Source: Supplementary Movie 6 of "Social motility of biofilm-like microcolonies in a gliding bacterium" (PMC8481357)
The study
The authors grow F. johnsoniae in small drops of medium under oil on glass, film the drops by time lapse, and study how the surface-associated cell clusters (microcolonies) develop and behave, using mutants, an inhibitor and computer simulation.

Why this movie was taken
It is part of the test of whether microcolony behaviour needs cell energy. The strain is wild type. A 2 µl drop was inoculated at about 10^7 CFU/ml and grown for 12 h so that microcolonies were already present; then 10 µM CCCP, which uncouples the proton motive force, was added. Single panel, bright field, no fluorescent marker, 6× magnification, room temperature. The whole drop, about 2 mm across, is in view, with oil outside it; the authors leave the drop's edge out of their measurements because of image artefacts there. The recording runs from 15 to 22 h after inoculation (about 3 to 10 h after CCCP), one frame every 5 min. No clock or scale bar is visible in the frames supplied.

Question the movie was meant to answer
What do wild-type microcolonies do, in position, size, number and shape, over the hours after CCCP is added?

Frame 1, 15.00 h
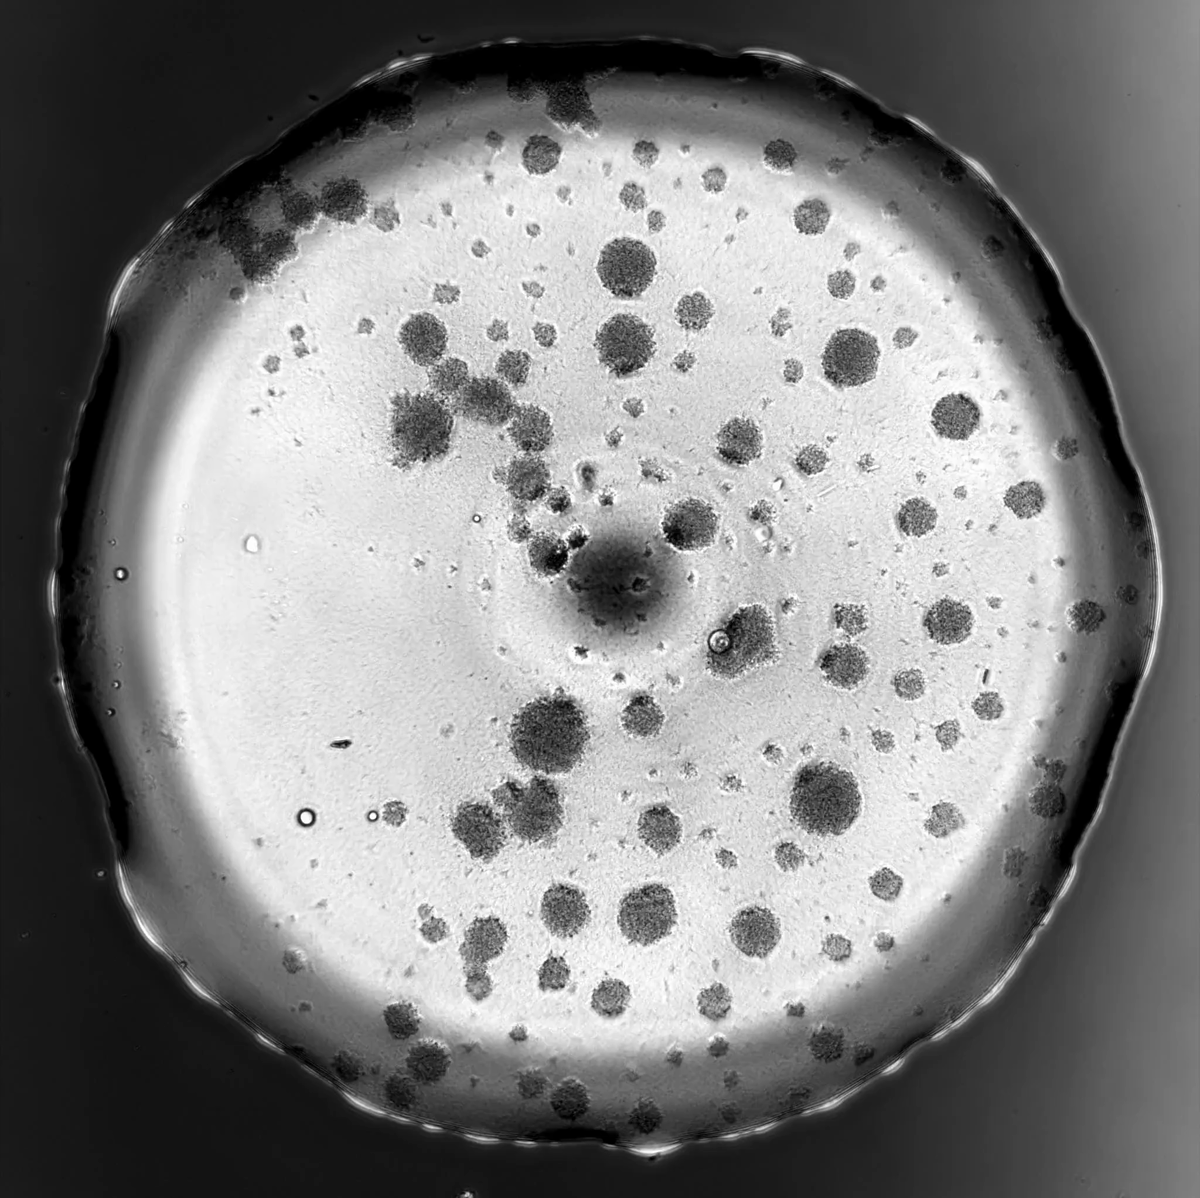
Each drop holds a population of *Flavobacterium johnsoniae* split between scattered cells on and above the glass and dense, surface-associated microcolonies, which stand out because packed cells block and scatter light. In this species, the proton motive force across the inner membrane powers the GldL/GldM motor, which drives adhesins such as SprB along the cell surface so that cells glide on a substrate. Cells gripping the glass at a microcolony's base could therefore move the whole cluster, and neighbours that meet could merge. CCCP carries protons across the membrane and collapses that force; on single cells on glass, 10 µM stops gliding quickly and reversibly (PMC8986121). It should also limit ATP supply and growth, so the test is whether position, size, number and shape still change.

About 3 h into treatment, the population is still well organised. Dozens of microcolonies remain compact and mostly round, from about 20 to 140 µm across if the drop is 2 mm, so uncoupling has not dissolved them. Several touch in chains or lobed pairs, such as those beside the centre, which may be mergers caught partway or simply neighbours in contact. One side of the drop is nearly bare. That side held many microcolonies at 12 h in the authors' untreated movie of what looks like this same drop, so it was cleared in between, perhaps when the CCCP was added. A single frame cannot show whether any of them are moving.

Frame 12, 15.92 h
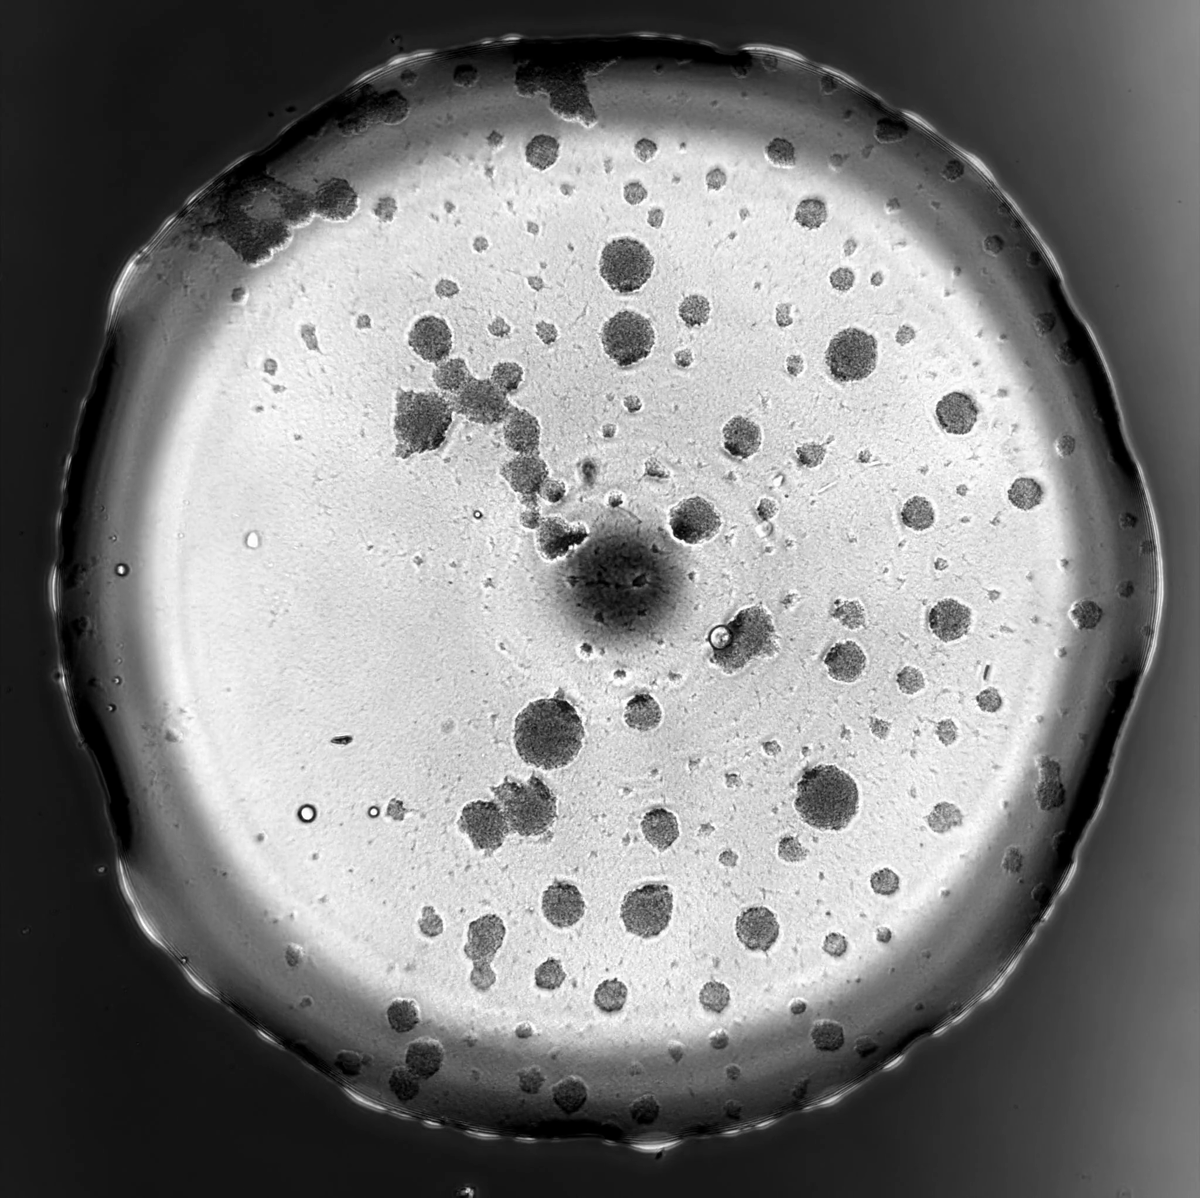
With the proton motive force presumably collapsed, the microcolonies almost stop travelling but are not completely inert. Over 55 minutes they shift about 3 µm relative to one another and rarely more than 7 µm, taking the drop as 2 mm wide. In the authors' untreated wild-type drop of the same age they move about 20 µm in an hour, so the contrast supports stalled gliding at their bases, although that is a different drop.

The microcolonies do tighten. Their ragged margins become smoother and clusters of all sizes lose a tenth or slightly more of their diameter, mostly in the first half hour. The grain inside them is still changing between frames but less with time, so cells packed in the mounds are probably shuffling and coming to rest. Loosely held edge cells may be detaching or packing inward. The untreated microcolonies also shrink, a little later, so tightening need not be an effect of CCCP. Nothing suggests net growth.

Where microcolonies already lay close, contacts tighten: the chain leading toward the centre closes small gaps, and two small neighbours on the sparse side join into one elongated body by about 15.6 h. Such short-range joining could reflect adhesion, slight drift or residual motor activity. The larger lobed pairs have not rounded up.

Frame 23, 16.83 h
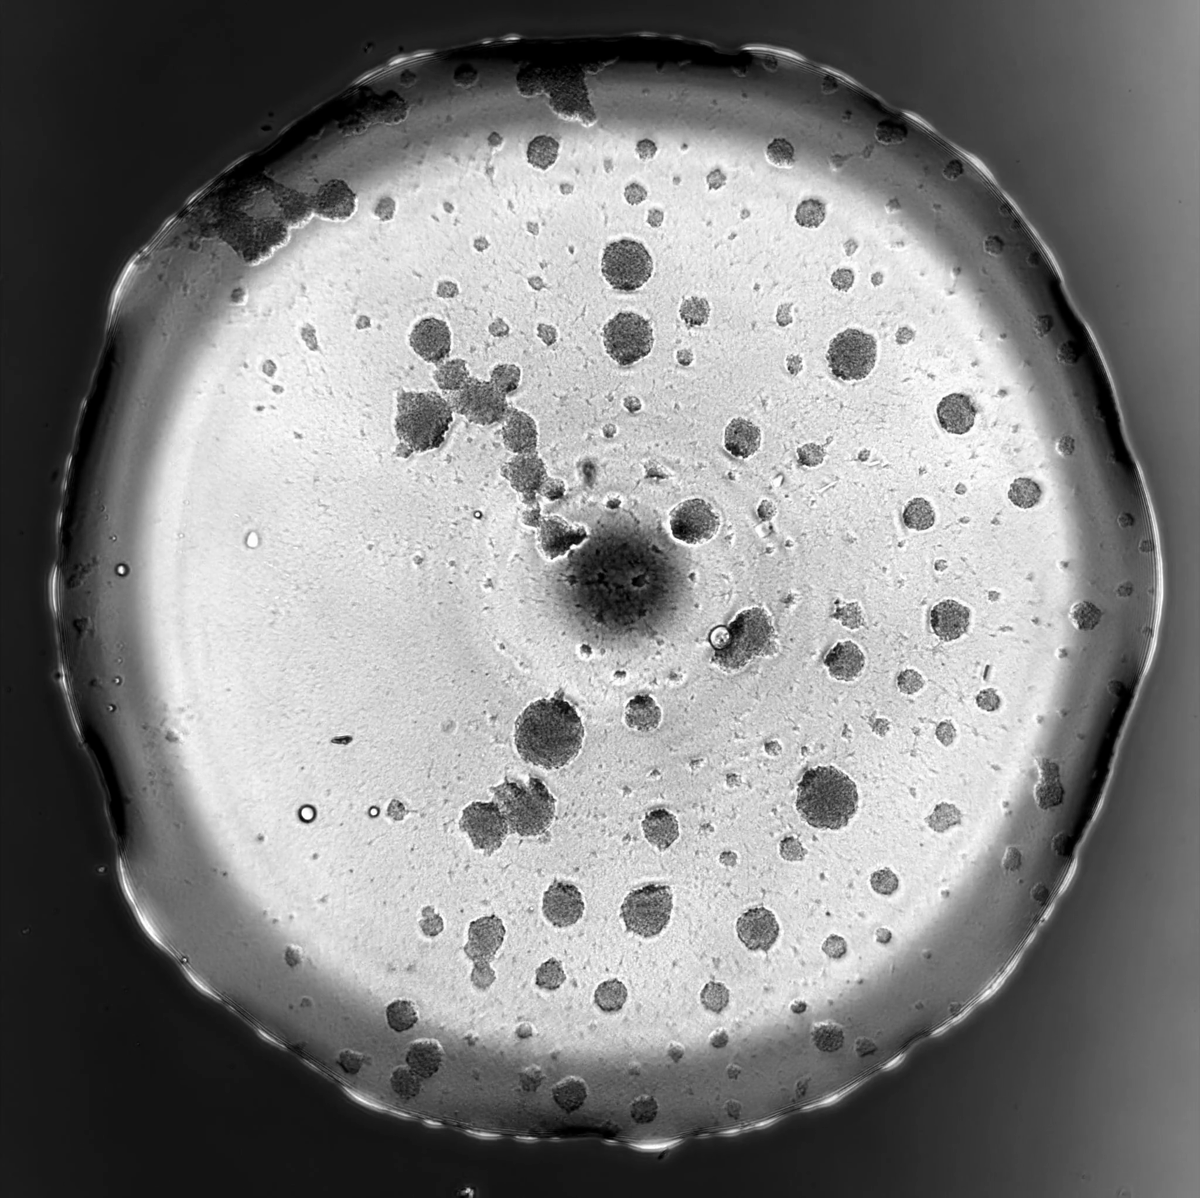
The microcolonies have come to a near standstill. Over these 55 minutes they shift only about 1 µm relative to one another, taking the drop as 2 mm wide, and I see no clear fusion, splitting or new microcolony away from the edge. Untreated wild-type clusters of this age, in the authors' companion drop, still move nearly 20 µm in an hour. The earlier tightening has levelled off: diameters change by only a few percent. It was therefore a brief adjustment, not the start of steady shrinkage or dispersal.

The touching microcolonies are the most telling. The chain toward the centre shifts only slightly, and the lobed pairs keep their notches instead of rounding up. The grain inside the clusters has also become far more constant from frame to frame, so cells within the mounds have largely stopped trading places. Contact and adhesion alone are evidently not remodelling them at this timescale; rounding probably needs cells to move past one another, which a stalled gliding motor would prevent. Cohesion so far has not needed such movement. The absence of growth fits energy limitation too, though nutrient or oxygen depletion could contribute.

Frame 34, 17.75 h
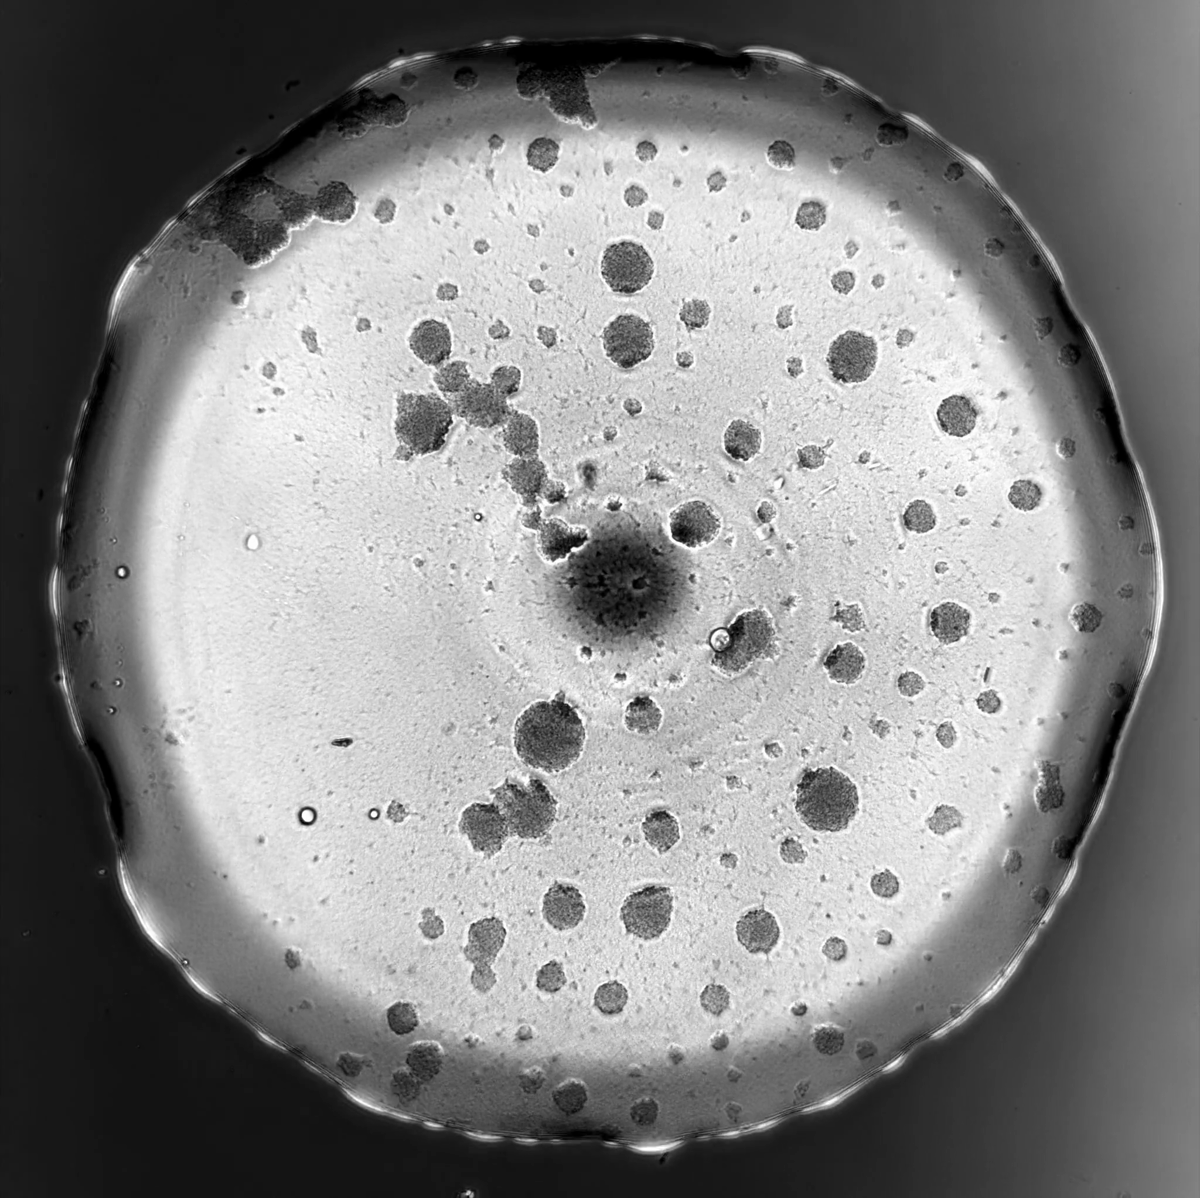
The microcolonies remain arrested, now almost 6 h into CCCP. They shift only about 4 µm, all in the same direction and together with the inert round droplets among them, so this is passive displacement of the whole field rather than gliding. Relative to one another they hold their places, and I see no clear fusion, splitting, growth or new microcolony away from the edge.

The chain toward the centre keeps its separate lobes, and the notched pairs stay unrounded. Nearly two hours of unchanged contact strengthens the earlier reading that adhesion holds these cells together but does not by itself rearrange them; cells probably cannot slide past one another while the gliding motor lacks proton motive force. Lasting cohesion without dispersal shows the clusters persist with little detectable activity, though stillness cannot distinguish stalled, starved or dying cells.

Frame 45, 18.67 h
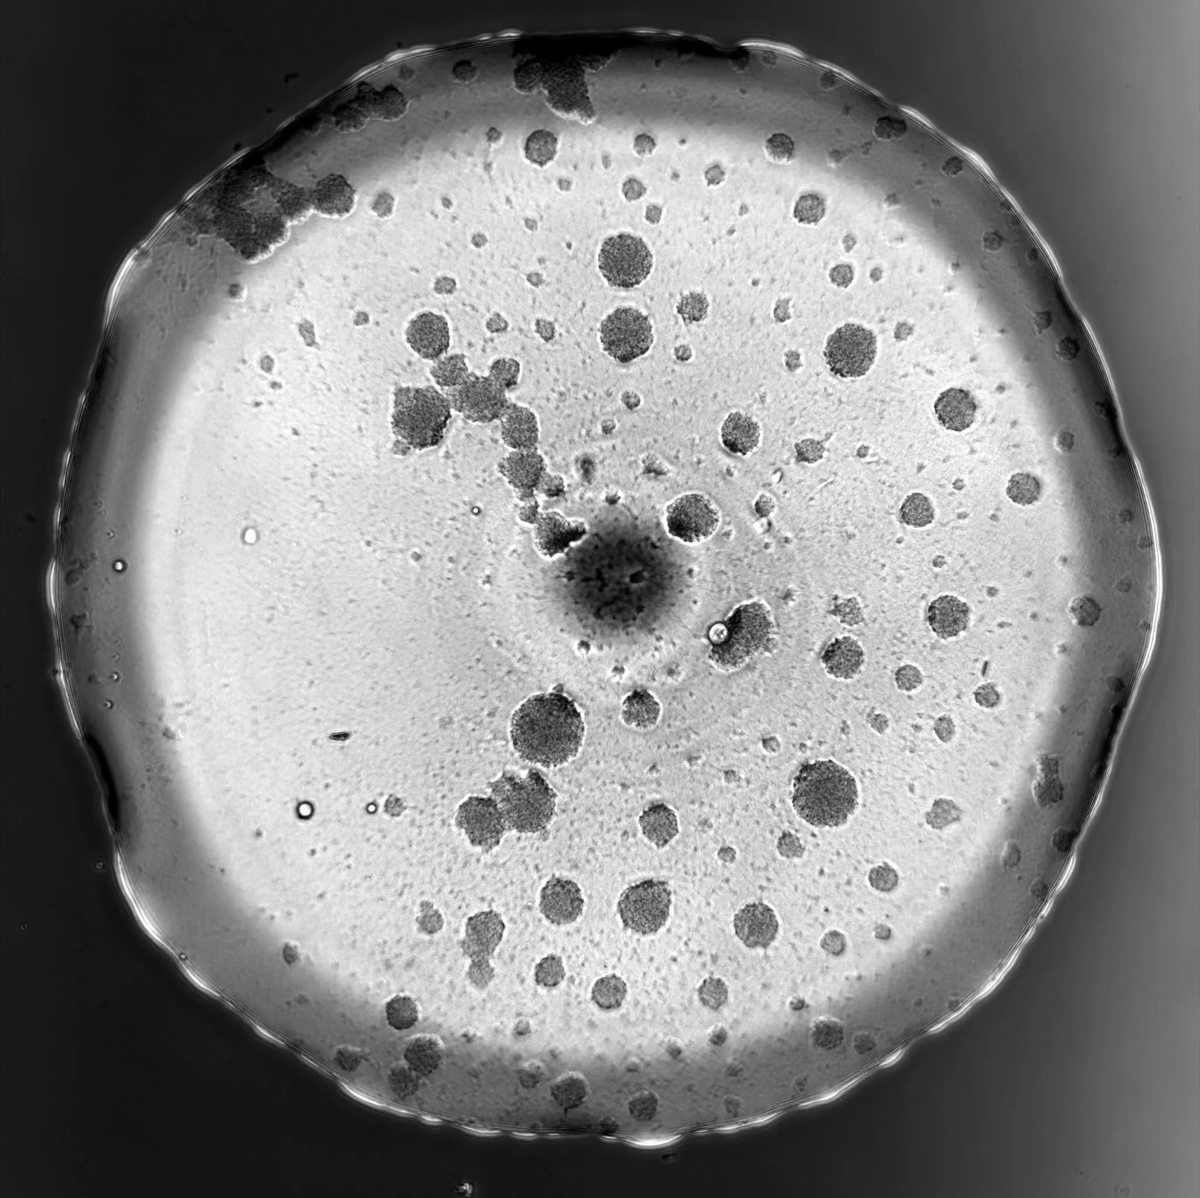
The microcolonies stay arrested as CCCP exposure approaches 7 h. Everything, including the inert droplets and the drop's outline, shifts together by about 10 µm (taking the drop as 2 mm wide), so this is drift of the view and not cell movement. Relative to their neighbours the microcolonies hold their places, and away from the edge I see no clear fusion, splitting or new cluster. Nearly all of them are now 2 to 4% wider, but the inert objects lose a little sharpness over the same minutes, so this is not yet evidence of spreading.

The chain toward the centre and the notched pairs still have not rounded, and the grain inside the clusters stays almost fixed. After almost three hours of unchanged contact, slow adhesion-driven coalescence looks less likely; the cells probably behave as a nearly solid packed mass when gliding cannot shuffle them. Specks between the clusters look more distinct while cluster margins soften slightly, but a focus change could do both, so this is not evidence that cells are detaching. Whether the cells are still viable remains unknown.

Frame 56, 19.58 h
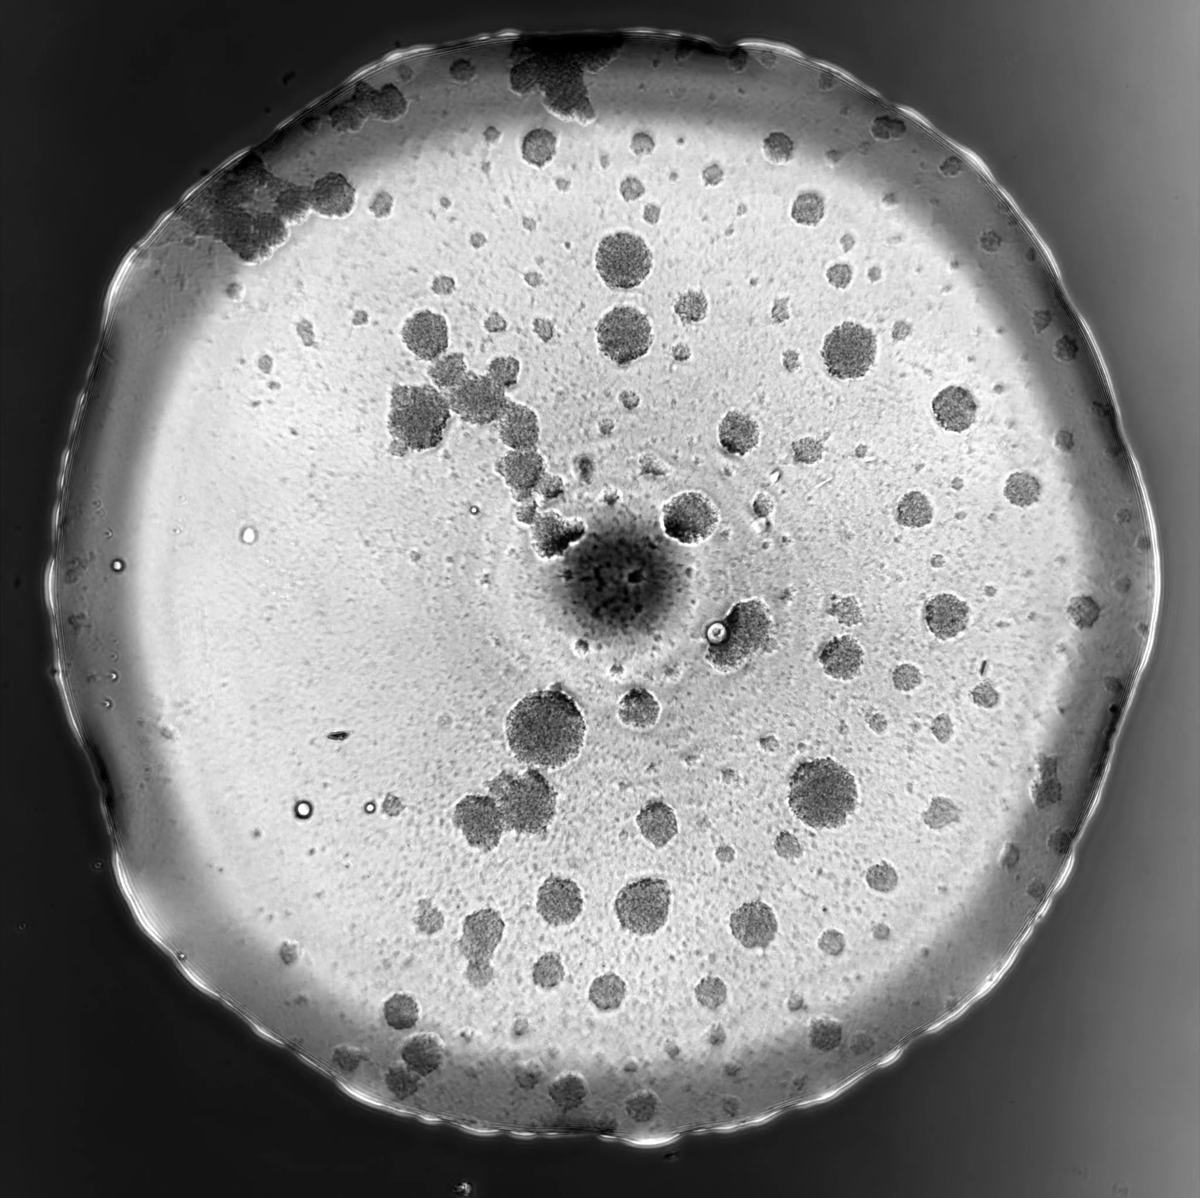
The microcolonies remain in place, now more than 7 h into CCCP, but they have begun to widen. They shift about 4 µm (taking the drop as 2 mm wide) together with the inert droplets, so the view has drifted and the clusters have not glided. I see no clear fusion, splitting or new microcolony away from the edge, and the chain and notched pairs stay unrounded.

The change is slow and drop-wide. Clusters of every measurable size are now about 8% wider than at their tightest, and the largest, just below the centre, has gone from about 127 to 135 µm in this interval. The droplets stay equally sharp and the gain grows with cluster size, which blur alone would not do. Edge cells may be loosening, partly reversing the early tightening, or residual growth may be adding a few cells. Specks between the clusters also become more numerous, by roughly half; they could be cells that settled or came loose, though single cells are not resolved.

The grain inside the clusters is still nearly fixed, so the mounds are easing apart without their cells being visibly reshuffled. That still fits cells held by adhesion while gliding lacks proton motive force.

